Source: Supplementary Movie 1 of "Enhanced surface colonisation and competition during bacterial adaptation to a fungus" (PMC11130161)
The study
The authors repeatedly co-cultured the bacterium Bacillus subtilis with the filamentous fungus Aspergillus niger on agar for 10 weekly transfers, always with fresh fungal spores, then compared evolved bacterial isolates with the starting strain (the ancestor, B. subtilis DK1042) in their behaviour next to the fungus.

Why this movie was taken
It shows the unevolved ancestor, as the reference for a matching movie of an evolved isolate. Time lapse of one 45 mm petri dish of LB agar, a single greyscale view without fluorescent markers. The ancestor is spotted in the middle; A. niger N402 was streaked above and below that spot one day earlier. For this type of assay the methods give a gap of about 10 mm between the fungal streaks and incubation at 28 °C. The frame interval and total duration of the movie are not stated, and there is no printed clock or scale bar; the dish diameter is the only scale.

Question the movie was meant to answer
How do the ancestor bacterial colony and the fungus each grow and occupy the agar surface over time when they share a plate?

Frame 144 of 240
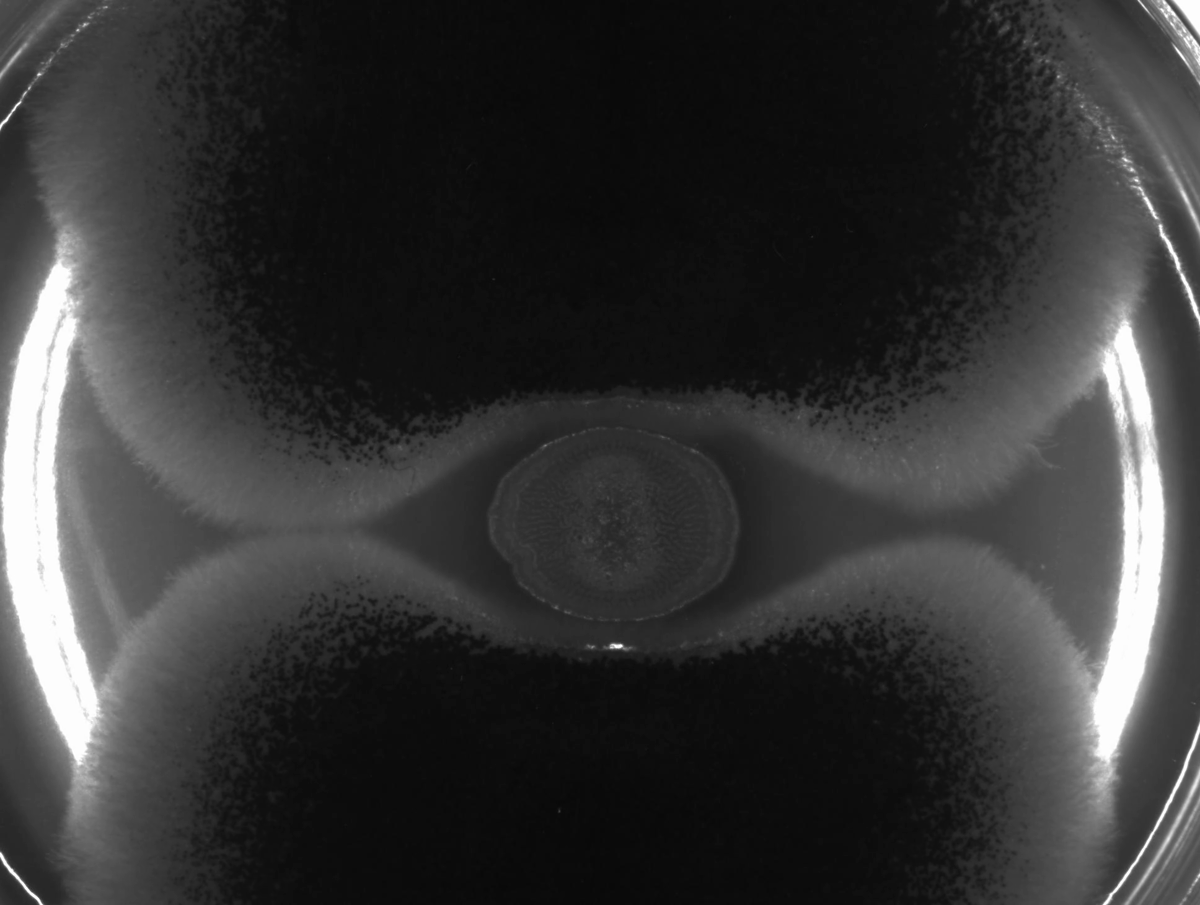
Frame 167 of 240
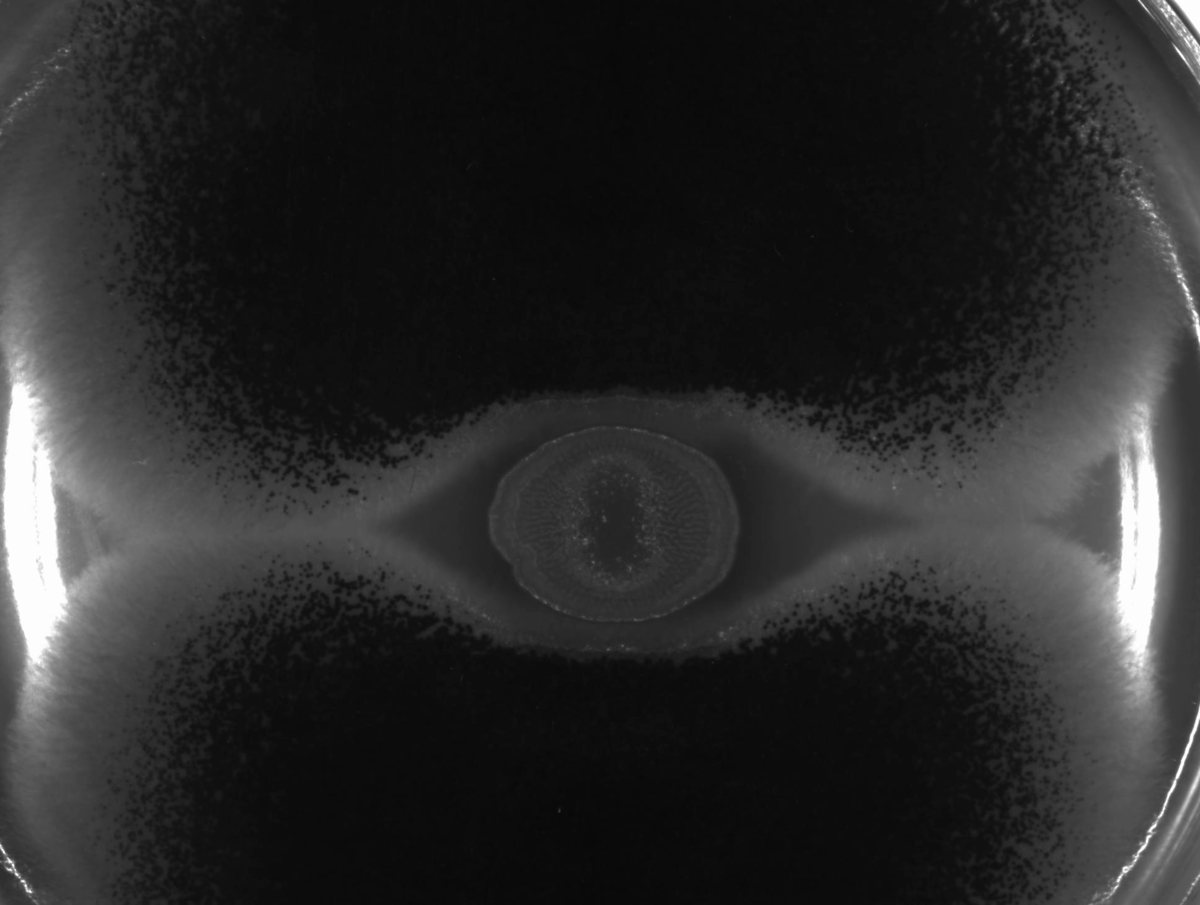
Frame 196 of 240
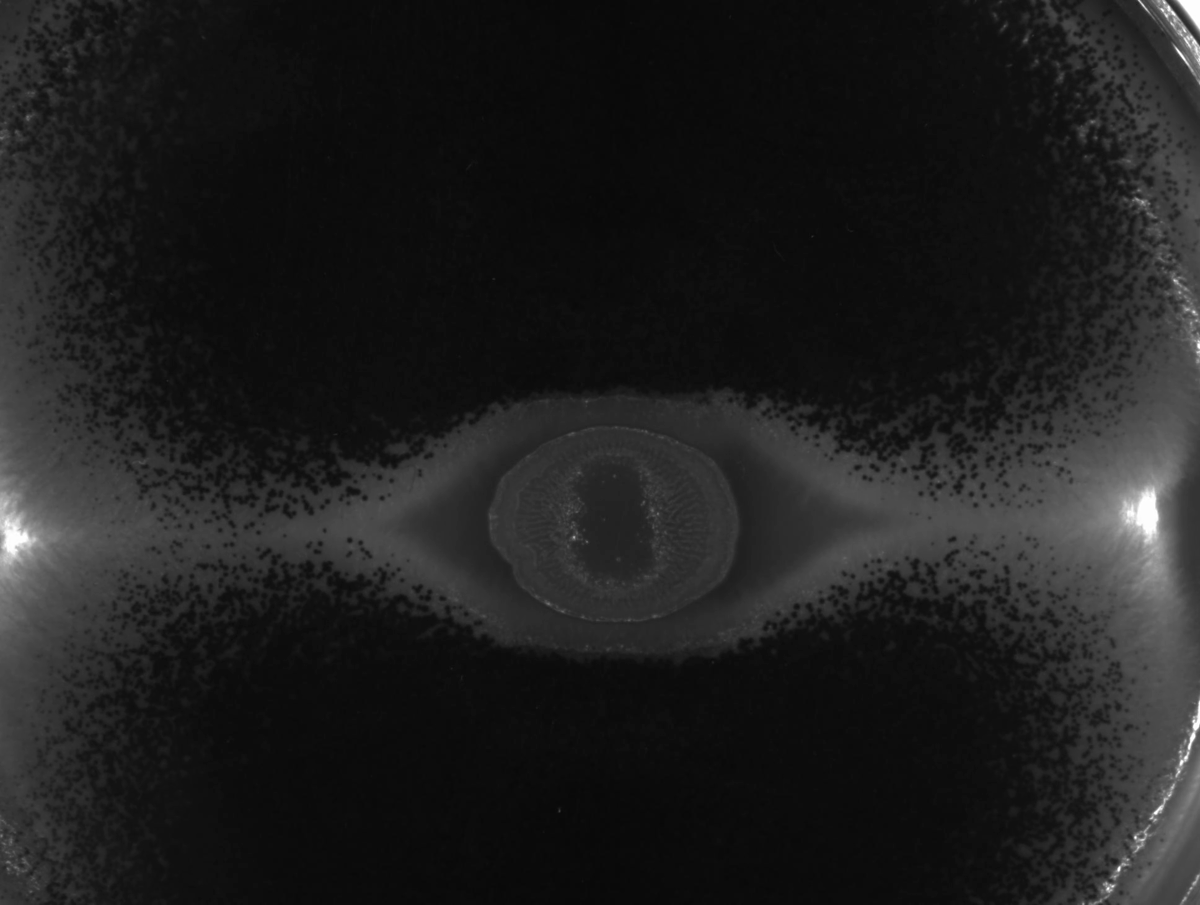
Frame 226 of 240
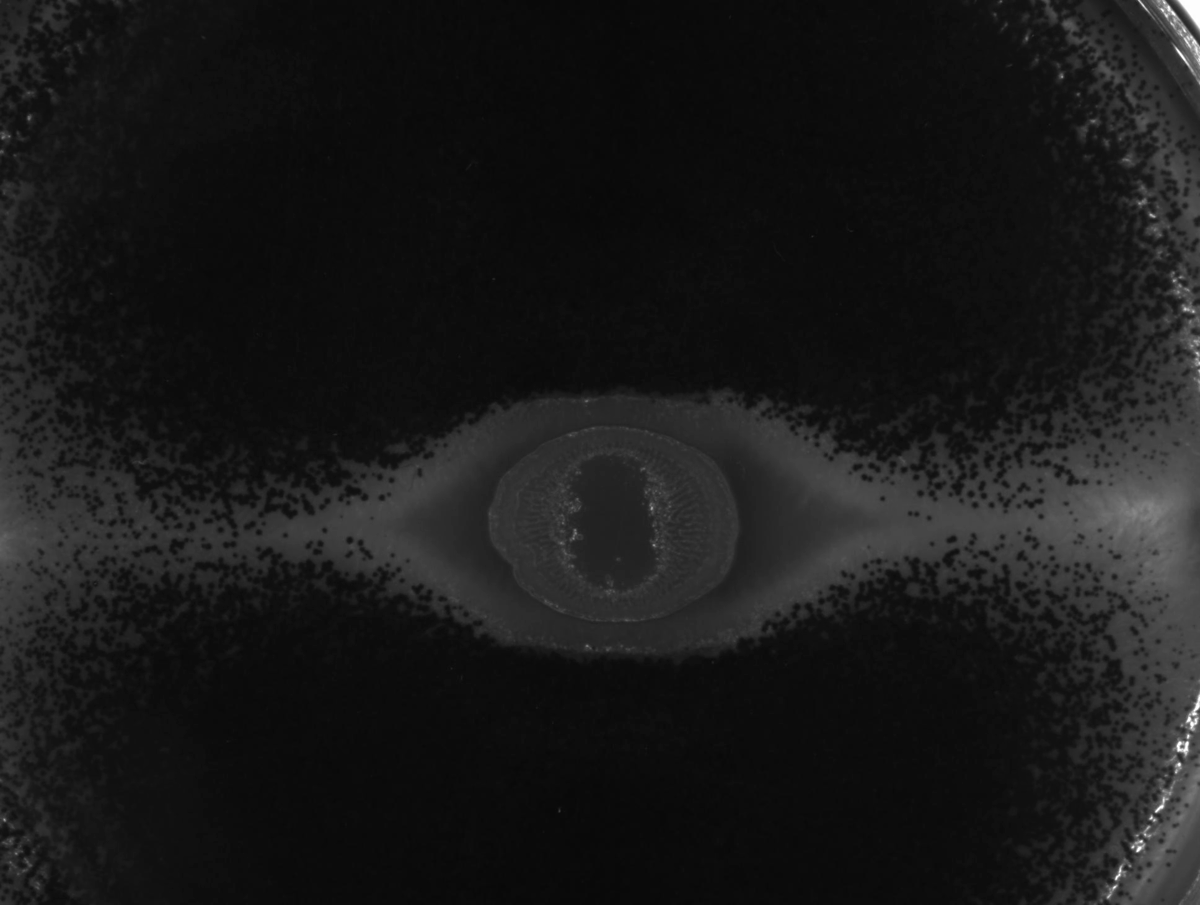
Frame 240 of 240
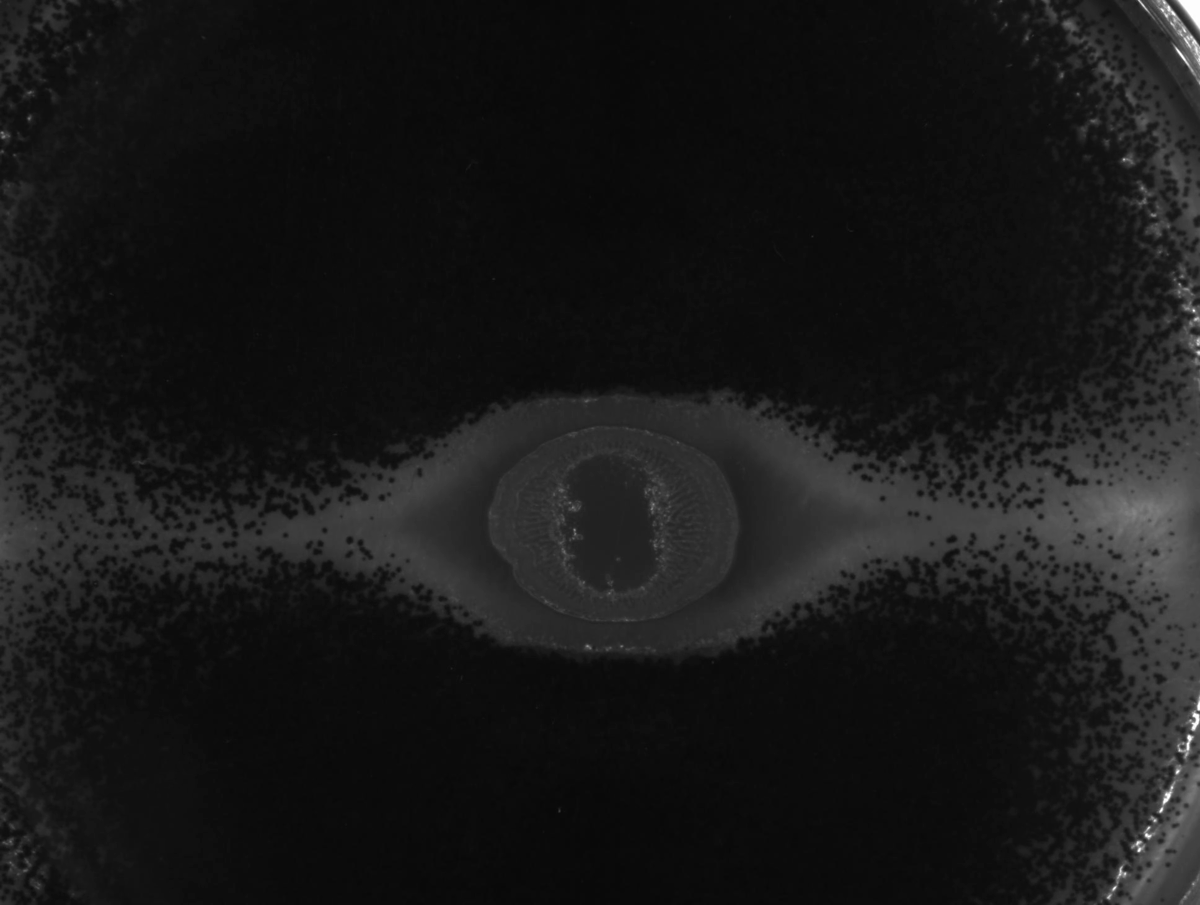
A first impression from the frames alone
The colony's central clearing is elongated toward the two fungi, across the colony's own long axis, and stalls near the height of the original drop. Seen: a speckled middle turns into a dark, sharp-edged oval that is longer along the fungus-to-fungus axis (about 5 mm) than along the corridors (about 3 mm), although the colony itself is wider along the corridors. By eye, the oval's long dimension is close to that of the frame 1 drop, while its width stays smaller. It widens until about frame 212 and then nearly stops. Inference: starvation or ageing of the oldest cells should give a roughly round clearing matching the drop footprint. An oval pointing at the fungi suggests that a fungal product, or depletion by the fungus, helps decide where cells lyse, sporulate or thin. Prophage or cannibalism-type lysis limited to founder-age cells is another possibility. Directional lighting or a wet depression could also shape the dark patch.

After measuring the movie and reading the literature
Bacterial colony hollows out along the fungus-to-fungus line
In one filmed plate, a bacterial colony between two fungal streaks lost its middle as a sharp oval pointing at the fungi, although the colony itself was wider the other way; whether the fungi cause this has not been tested.

The deciding test is missing: no colony without fungus was filmed, so any link between the hole and the fungi is inference. What is seen rests on one ancestor colony (1 of 1), and the evolved isolate does not form the hole (0 of 1).

In that colony the centre really is lost, and the lost area points at the two fungi. From frame 145 a speckled middle becomes a dark, sharp-edged hole. By frame 240 it is 137 px along the fungus-to-fungus line and 96 px across, roughly 5.2 by 3.7 mm, inside a colony 195 px high and 250 px wide. At 40-50 px from the centre, tissue toward the fungi clears at frame 175, against 229 toward the corridors, where only a fifth clears. The hole reaches 96% of the height of the original drop but two thirds of its width. It slows rather than stalls, and grows rounder.

Light alone is an unlikely cause: nothing drifts, surface texture vanishes and the grey level falls slightly below agar. Whether cells lysed, formed spores or thinned out cannot be told.

The axis appears before the hole. By frames 104-124 a smooth band already lies along it. By frame 80 the colony had almost stopped growing toward the fungi while it still spread sideways, so colony shape or tension could set the axis.

The evolved isolate CoEvo2 gives mixed support. Its fungus-facing flanks dim before its corridor flanks in 14 of 15 comparisons, but they also lie nearer a stalled edge, and the texture measure is inconsistent. Its centre stays as a speckled disc, slightly longer along the corridors.

My best guess is that the fungi drain food from above and below while the corridors feed the sides, and the crowded founder area starves first along that strip. A fungal product, growth mechanics and unevenness of one plate remain open. Founder age alone should give a round hole.

The paper uses the movies to show spreading, and no passage found mentions the clearing. Fig. 3b and Supplementary Fig. 5b carry the same pictures, with a paler middle and darker sides, unremarked. Small plate photographs in Figs 1b and 2e show no evident axis. The nearest paper opened describes a Streptomyces neighbour that lyses B. subtilis colonies at a distance; others describe spore-rich centres and colony disappearance with puncta. What is left as new is the axis, in one colony: a modest new case of a known kind. Repeats with no streak and one streak would settle it.

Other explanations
1. Growth shape or mechanics. Colony height is 195 px at frame 80 and 195 at 140; width goes from 233 to 251 and stops by about 116. Radial stripes form left and right and leave an unstriped middle band that the hole later fills. For: the band precedes the hole. It would be an indirect fungal effect. Against: does not by itself explain loss of mass. About 25%.
2. Fungal product (acid, antibiotic, volatile). For: same axis. Against: clearing starts in the centre and spares the near rim; the ancestor restricts acidification. About 20%; not separable from depletion here.
3. Founder-age lysis alone (prophage, cannibalism). For: starts in the centre and ends at the drop edge along one axis. Against: a round drop should give a round hole, yet a third of the drop width survives; in CoEvo2 the central disc is the part that persists. About 10% alone; likely a contributing condition.
4. Unevenness of this one plate (drop thickness, agar). A single ancestor colony cannot exclude it. About 15%.
5. Lighting alone. Against: texture vanishes, the edge advances over 90 frames without drift, and the other plate under what looks like the same setup shows no such oval. About 5%. A sunken surface as part of thinning remains open.
Percentages are overlapping judgements.

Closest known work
Nearest: PMC4672918 (opened at matching passages). A Streptomyces neighbour makes a translucent patch spread in a B. subtilis colony through a lytic product acting at a distance. Same: clearing of a B. subtilis colony linked to a neighbour. Differs: bacterium not fungus; here the clearing starts in the middle and the near rim survives.
PMC13343845 (opened at matching passages): B. subtilis colonies alone on MSgg have spore-rich centres, vegetative rims and few dead cells. Same: centre and rim differ. Differs: circular zones, no hole, no fungus.
PMC13729185 (opened at matching passages): cites colony mass disappearing after more than two weeks with small microcolonies left, under constitutive ytr expression. Same: mass lost, specks left. Differs: genetic cause, no axis.
PMC12516960 (search result only): Penicillium acid precipitates B. subtilis lipopeptides; a different outcome.
Nine searches returned no oval clearing aligned with a fungal neighbour. What is left as new is only the axis, in one colony.

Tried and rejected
A threshold of 31 found no hole because it lay below the core grey value; 40-46 worked. Equal-distance erosion from the colony edge rejected: margins about 29 against 75-80 px. Drift, flash frames and lighting alone rejected. The CoEvo2 texture test gave no consistent lead, and north-flank texture half-loss at 140 px (frame 148) is close to the corridor flanks (152) because of bright specks; the repeat therefore rests on intensity. In the intensity test the one failure is 155 px at 30% loss, where the north flank (128) is later than the west (124). I dropped my earlier wording that the founder disc of CoEvo2 is nearly round evidence for the axis: it is slightly elongated the other way.

